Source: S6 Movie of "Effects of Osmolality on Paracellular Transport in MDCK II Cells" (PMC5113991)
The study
The authors grow sheets of MDCK II cells (a dog kidney epithelial line) on filters, change the osmolality of the solution on the apical or basal side, and examine ion passage between the cells, tight junction proteins, the cytoskeleton and the cell surface.

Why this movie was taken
It follows the actin cytoskeleton live during one of these osmotic changes. The cells are a stable clone expressing Venus-Lifeact, a fluorescent marker of F-actin (shown in grey; brighter means more signal). They were cultured for 6 days on the reverse side of a filter insert. In the 'apical hyposmotic' condition, NaCl in the apical solution is halved (140 to 70 mM) without sucrose to make up the osmolality. Single panel, 60x lens, CCD camera, 37°C. Imaging began immediately after the solution change, one image every 30 s for 30 min (61 frames); the printed clock runs from 00:00 to 00:30, apparently hours:minutes. No scale bar is visible in the frames. A companion movie shows the same marker under the 'apical isosmotic' condition.

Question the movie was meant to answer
Does the F-actin signal change over time after the apical solution is made hyposmotic, and if so, where and how?

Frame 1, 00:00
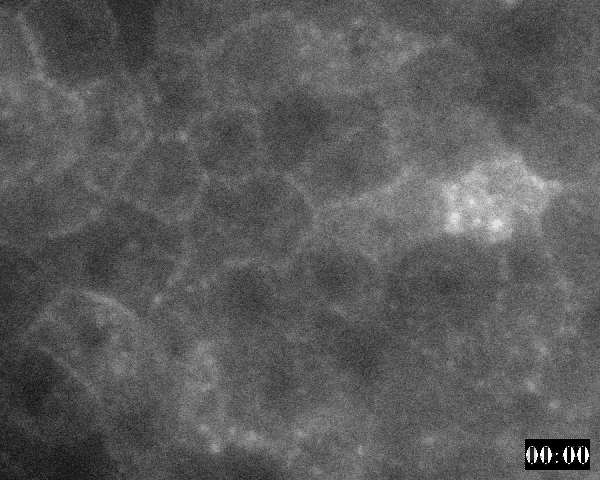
These MDCK II cells form a sealed kidney-type sheet, with tight junctions encircling each cell near its apex and controlling ion passage between neighbours. In such epithelia, actin lies beneath those junctions as a contractile belt, lines the lateral membranes, supports apical microvilli and forms basal fibres, so it links cell shape to the paracellular barrier. Halving apical NaCl without replacing the osmolality should draw water into the cells across the apical membrane and, through or between them, toward the saltier basal side. The dilution also lowers apical Na⁺ and Cl⁻, so osmolality is not the only variable. The test is whether F-actin reorganises in response, and where.

At this starting point the cells keep only modest cortical actin: Lifeact marks thin, discontinuous borders, a few brighter arcs and scattered puncta, over a diffuse signal that probably mixes unbound probe, out-of-focus light and apical surface actin. One cell is far brighter and studded with puncta; higher probe expression or denser apical actin could explain it, so brightness between cells is not a fair measure of F-actin. Because imaging began just after the switch, this is a near-baseline, with swelling possibly already under way. Change within each cell will be the useful evidence.

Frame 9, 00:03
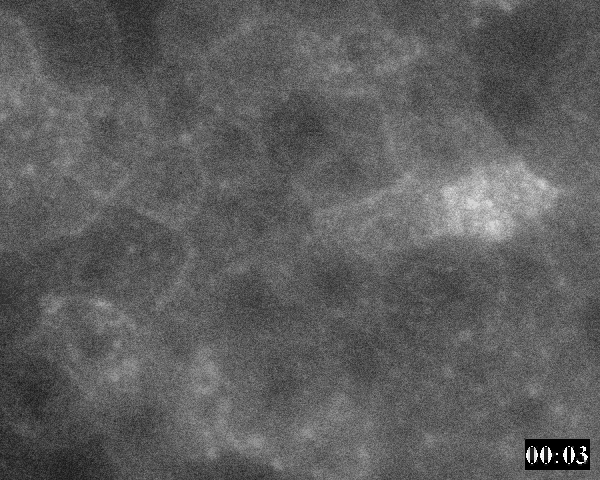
The sheet shows no general F-actin build-up in the first three minutes; instead, most cells' cortical outlines become harder to resolve. The thin borders of the small central cells fade progressively, while a few neighbours keep theirs, and the brightest cell's distinct puncta merge into a more even texture. Water entry could be doming the apical surfaces and carrying the junctional belts out of the focal plane; in many cells, swelling also loosens cortical actin. Sheets given an isosmotic solution lose border contrast in their first minutes too, so the fading is better blamed on the solution change or focus than on dilution, and is not evidence of disassembly.

A few cells do something more local. Near the sheet's dimmer corner, the arc of cortical actin along one cell's side brightens and gains an intense spot by about one minute, then weakens and breaks into patches by three. At about two minutes, F-actin also flares more weakly where borders meet beside a small central cell, and along a short border below the brightest cell. Each lasts a minute or two, probably local actin assembly or contraction at stressed contacts. The isosmotic sheet shows no flares of this kind, so a link to the dilution is plausible, though each could still be ordinary cortical turnover.

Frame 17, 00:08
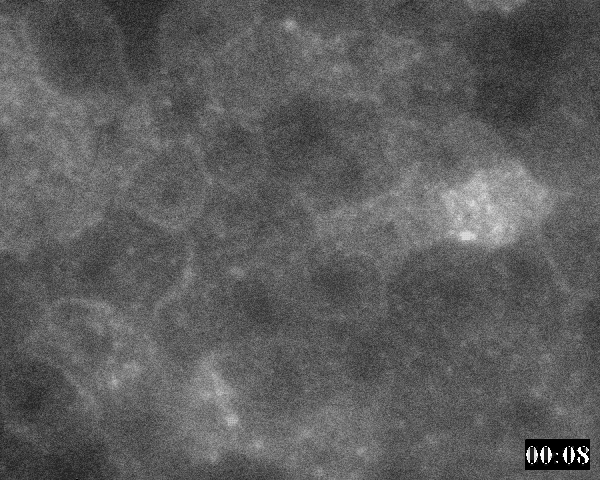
The cells still show no sheet-wide F-actin build-up about eight minutes after dilution, but their cortical actin flares at one contact after another. The clearest case is a small F-actin ring that opens at about five minutes where thin borders run into a diffuse patch. It doubles in area in about a minute and a half, reaching roughly a third to half the width of a small cell, is brightest between six and seven, and collapses into a short streak with a bright spot by eight. Under the same dilution, companion movies show circular structures at cell contacts, poor in claudin-2 and rich in Lifeact, that swell and vanish within 30 seconds to several minutes, and this ring is probably one of them. It behaves like a bleb or bulge at the contact that gains an actin cortex and is then pulled back; blebs elsewhere retract over 1–2 minutes as their cortex reforms [PMC4632591]. An actin-lined cup or vacuole could look similar.

Briefer flares occur elsewhere: a second spot at the corner of the arc-bearing cell and one between central cells, both near four minutes, one on a border at the sheet's far edge near eight, and one on the brightest cell's edge at the end. Borders look faintest near five to six minutes and are partly clear again by eight, as when belts shift through the focal plane; they were not lost.

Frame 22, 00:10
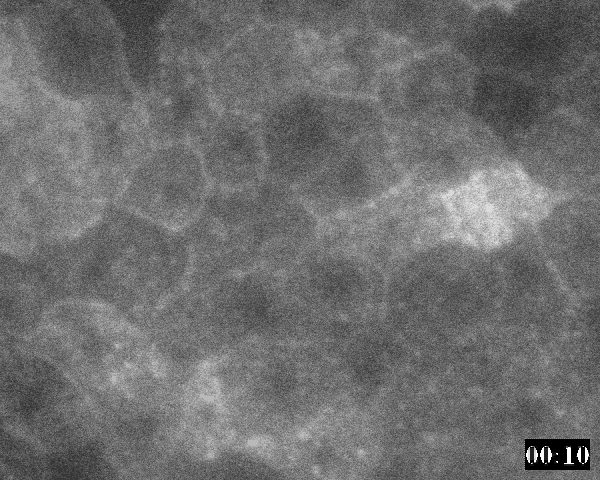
The sheet's cortical F-actin continues to become easier to see along many cell borders, extending the recovery from the earlier fading. From about nine minutes the small central cells regain nearly closed outlines, neighbouring cells gain distinct edges, and the borders beside the brightest cell sharpen. Cells may be strengthening the cortex against swelling, or their junctional belts may be returning to focus as cell height settles. The gain is modest and shared by junctions and surface texture alike, so focus is hard to dismiss, and this suggests but does not prove actin assembly.

The intense local structures behave differently. The brightest cell largely loses its edge spot within about 30 seconds, and the spot on the border at the sheet's far edge is gone by about ten minutes. The streak left by the small ring keeps its spot briefly before giving way to a faint, diffuse loop with a darker area beside it. Such short lives fit local assembly and disassembly, or membrane bulges forming and being pulled back at contacts, more than stable fibres. Most cells otherwise hold their shape and arrangement, with no visible breach of the sheet, so the contacts absorb these events without coming apart.

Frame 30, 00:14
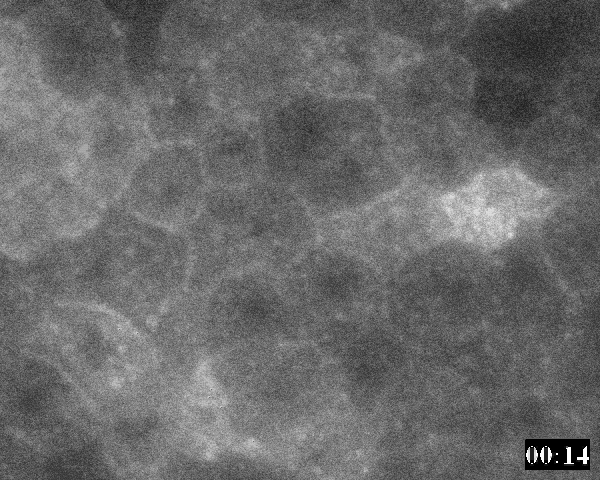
The cells hold their cortical F-actin over these four minutes rather than building it further. The borders that emerged around ten minutes persist: the large central cell and its small neighbours keep angular, nearly closed outlines. Their clarity fluctuates, however, with many crispest near twelve minutes and slightly softer by fourteen. Steady actin assembly should have kept strengthening them, so small changes in cell height or focus remain a good explanation. The angular outlines suggest neighbours still pull on shared junctions, and the sheet stays continuous.

Local remodelling continues, partly at the same contacts. Where the small ring had collapsed, a curved F-actin band gathers beside a dark hollow around twelve minutes, gains a bright spot and turns diffuse again within about a minute. Repeated remodelling at one site suggests a weak or strained contact where the membrane bulges again, though a fold passing through focus could look similar. By the end, a cortical spot has also condensed on the border of a dim cell at the sheet's far edge. The adjacent arc-bearing cell keeps its curved cortex while its puncta rearrange, and the brightest cell shows no clear contraction or spreading.

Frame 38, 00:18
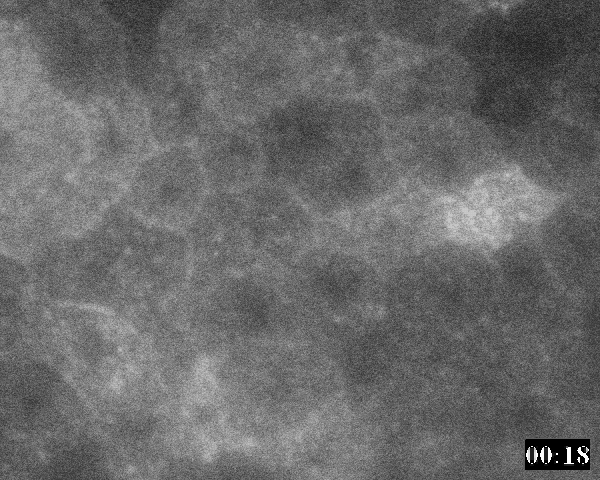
The sheet still builds no lasting F-actin at its junctions. The small central cells keep their thin cortical outlines to 18 minutes, if less crisply than near twelve. The final image looks softer overall, but mostly because its display contrast is lower, so it does not show that cells lost junctional or surface actin. The sheet remains continuous and its cell pattern is unchanged.

Three brief local events stand out. The cortical spot on the dim cell's border at the sheet's far edge persists to about 16 minutes, then disappears by the next image. At the margin of a large cell in the lower part of the sheet, F-actin gathers into a compact spot for about a minute around 15–16 minutes, then disperses. On a border of the dim region beyond the brightest cell's pointed end, a short streak appears faintly after 16 minutes, brightens near 18, then almost vanishes within 30 seconds. All three fit short bursts of actin assembly at cell edges, perhaps at small bulges being drawn back, although folds crossing the focal plane remain possible. In the cell with the curved cortical arc, only a shorter stretch stays distinct, so part of that arc may have relaxed or left focus.

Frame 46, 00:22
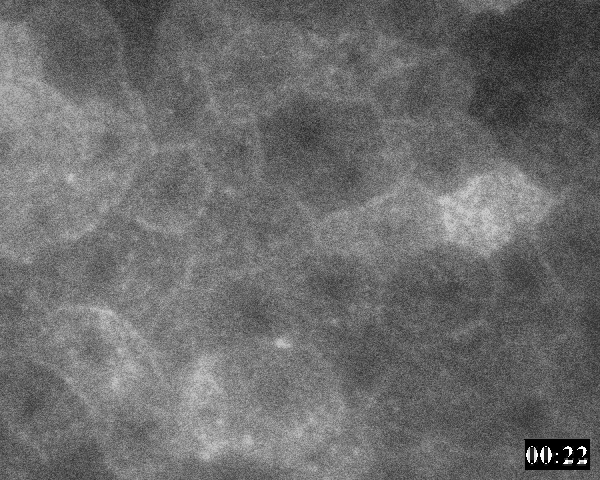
The cells keep their junctional F-actin at a steady level: the small rounded cell near the centre, the large angular cell beside it and several neighbours hold their thin borders, with no clear gain over these four minutes. The cell with the curved arc shows a longer stretch of cortex down its side.

The brightest cell redistributes its F-actin. Along the side facing its elongated neighbour, a band of closely spaced puncta, dim relative to the cell's interior at 14 minutes, becomes at least as bright as the interior by about 20 and stays so. Cortical actin may be gathering at that contact, or an apical edge may be coming into focus; the cell's outline shows no clear contraction.

A more local event occurs at the margin of the large lower cell, at the same place as the brief spot seen near 15–16 minutes. A faint, diffuse F-actin patch appears between 20 and 21 minutes, then condenses into an intense spot by 22. A diffuse patch that sharpens while other borders change little suggests focal actin assembly or compaction, perhaps around a bulge being drawn back. Its return to the same site suggests a contact prone to giving way and being repaired; its cause remains uncertain.

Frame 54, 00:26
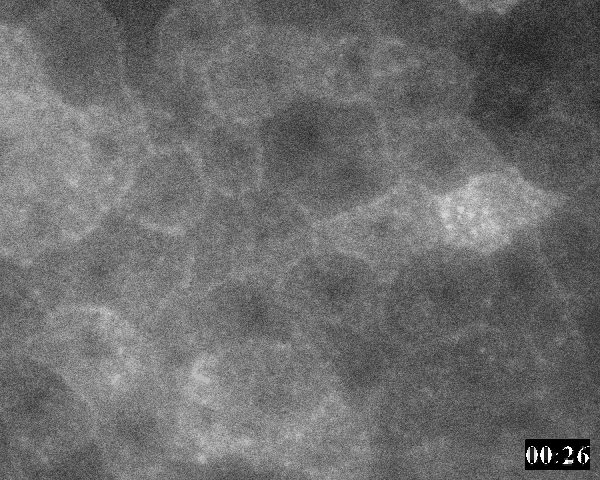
The cells keep their junctional F-actin without adding measurably to it. The rounded cell's outline looks nearly closed at 24–25 minutes, joined to its neighbours at distinct corners, and it largely holds this to 26. Its clarity varies no more than the image contrast does, so a belt reinforcement is not supported. The angular contacts and continuous sheet show no sign of junctions coming apart.

The brief, intense flares have now quietened: the spot at the large lower cell's margin fades to a trace within about a minute, which argues against a stable fibre anchor, and no new one as strong replaces it. In the bright patch where the ring had formed, weaker remodelling continues: F-actin resolves into a small hook around 24–25 minutes, blurs, then reappears at 26, perhaps a membrane fold or a partial actin cup. One possible reason for the quiet is that the cells have adjusted to the dilution, since kidney cells recover part of their volume after swelling [PMC2809319], but volume is not measured here. The brightest cell keeps its band of actin along the contact with its neighbour, and its mottling ends as more discrete puncta, possibly clustered microvilli coming into focus, while its outline holds.

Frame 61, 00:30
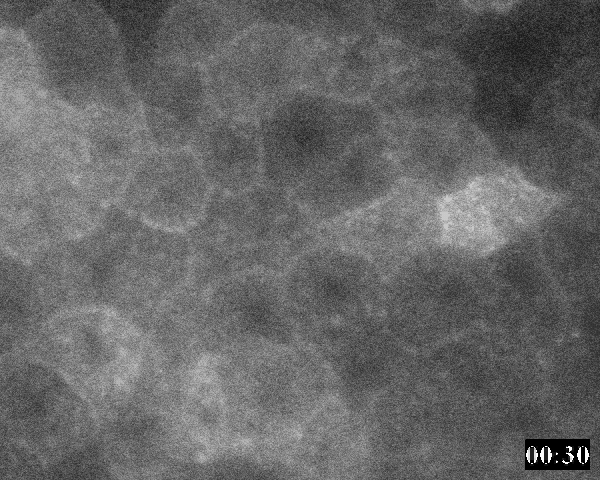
The cells end the half hour with thin, continuous junctional F-actin and no sustained, sheet-wide build-up. The small rounded cell keeps a nearly closed outline, best defined at the end along its lower side, while several neighbouring borders only waver in clarity. Some belts may be modestly reinforced, but the gain is no larger than earlier swings that fit changes in cell height or focus.

The brightest cell's discrete puncta give way to a finer mottle, while the denser F-actin band it has carried since about 20 minutes, along the side facing its neighbour, persists. This could be cortical actin held at that contact or an apical edge in focus. The lower cell's hook loses its shape within about a minute, leaving a diffuse patch, as expected of a transient fold or cup, and no new intense flare appears.

Overall, the visible response is a series of short-lived F-actin flares at cell contacts in an intact sheet, most of them in the first third of the movie. A second diluted sheet shows a similar number and the isosmotic sheet none of comparable size and duration, which ties them to the dilution. The slow changes in border clarity occur in the isosmotic sheet too and are not specific to it.

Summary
MDCK II cells form a barrier sheet whose tight junctions are linked to an actin belt; apical microvilli and cortex also contain actin. Diluting the apical solution should draw water into the cells and test these structures, although swelling was not measured here. At 00:00 Lifeact marked thin, patchy borders and many puncta, coarsest in one very bright cell. Borders became fainter until about 00:05–00:06, recovered by 00:10–00:12, then changed little to 00:30. Meanwhile, F-actin flared briefly at one cell contact after another: a cortical arc (00:01, again at 00:04), a small ring that doubled in area and collapsed (00:05–00:08), spots on several borders (00:04–00:08), a streak (00:16–00:18) and a marginal spot that appeared twice at the same place (00:15–00:16 and 00:22). About 20 detected flare signals lasted 30 seconds to about two and a half minutes; three were parts of the ring and its remnant. Fifteen began in roughly the first ten minutes, and none after about 00:22. The brightest cell gathered a lasting F-actin band along one contact from about 00:20. The sheet stayed visibly continuous, but barrier function cannot be read from Lifeact.

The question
Largely answered. The F-actin signal changes mainly as brief, focal flares, most of them at cell borders, without a sustained, sheet-wide increase. The companion movies make dilution the likely cause: the same detection found 24 flares in a second hyposmotic sheet and none in the isosmotic sheet. That is only two sheets against one. The shared fading of borders is different, because the isosmotic sheet also loses border contrast in its first minutes; a response to the solution change, cell height or focus explains it at least as well as actin turnover. The apparent softening at 00:18 was mostly a drop in display contrast. With one focal plane and contrast that varies between images, modest junctional reinforcement cannot be excluded.

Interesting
First, the ring at 00:05–00:08 resembles the circular structures reported at cell contacts in the companion movies, poor in claudin-2 and rich in Lifeact. Confidence that they are the same kind of structure is moderate to high. They may be bulges or blebs at contacts that gain an actin cortex and are pulled back; elsewhere, blebs retract over 1–2 minutes as their cortex reforms [PMC4632591]. Confidence in that identity is low to moderate. Imaging claudin-2, membrane and myosin II with Lifeact, with and without blebbistatin, would test it.

Second, flares recur: at the ring's site (a hollow edged with actin at 00:12, a hook at 00:24–00:26) and at the large lower cell's margin. Some contacts may be weaker or under more tension. Confidence is moderate for the recurrence, low for the cause. Their decline with time could reflect volume recovery, which a volume marker would test.

Third, the brightest cell's coarse puncta give way to a finer mottle, and a group of cells at one edge of the sheet brightens relative to the rest, mostly by 00:09, and looks more smoothly domed. Unfolding of swollen apical membrane could explain both. However, puncta also appear to thin out in the isosmotic sheet, so confidence in an osmotic cause is low. Z-stacks with a membrane dye would help.

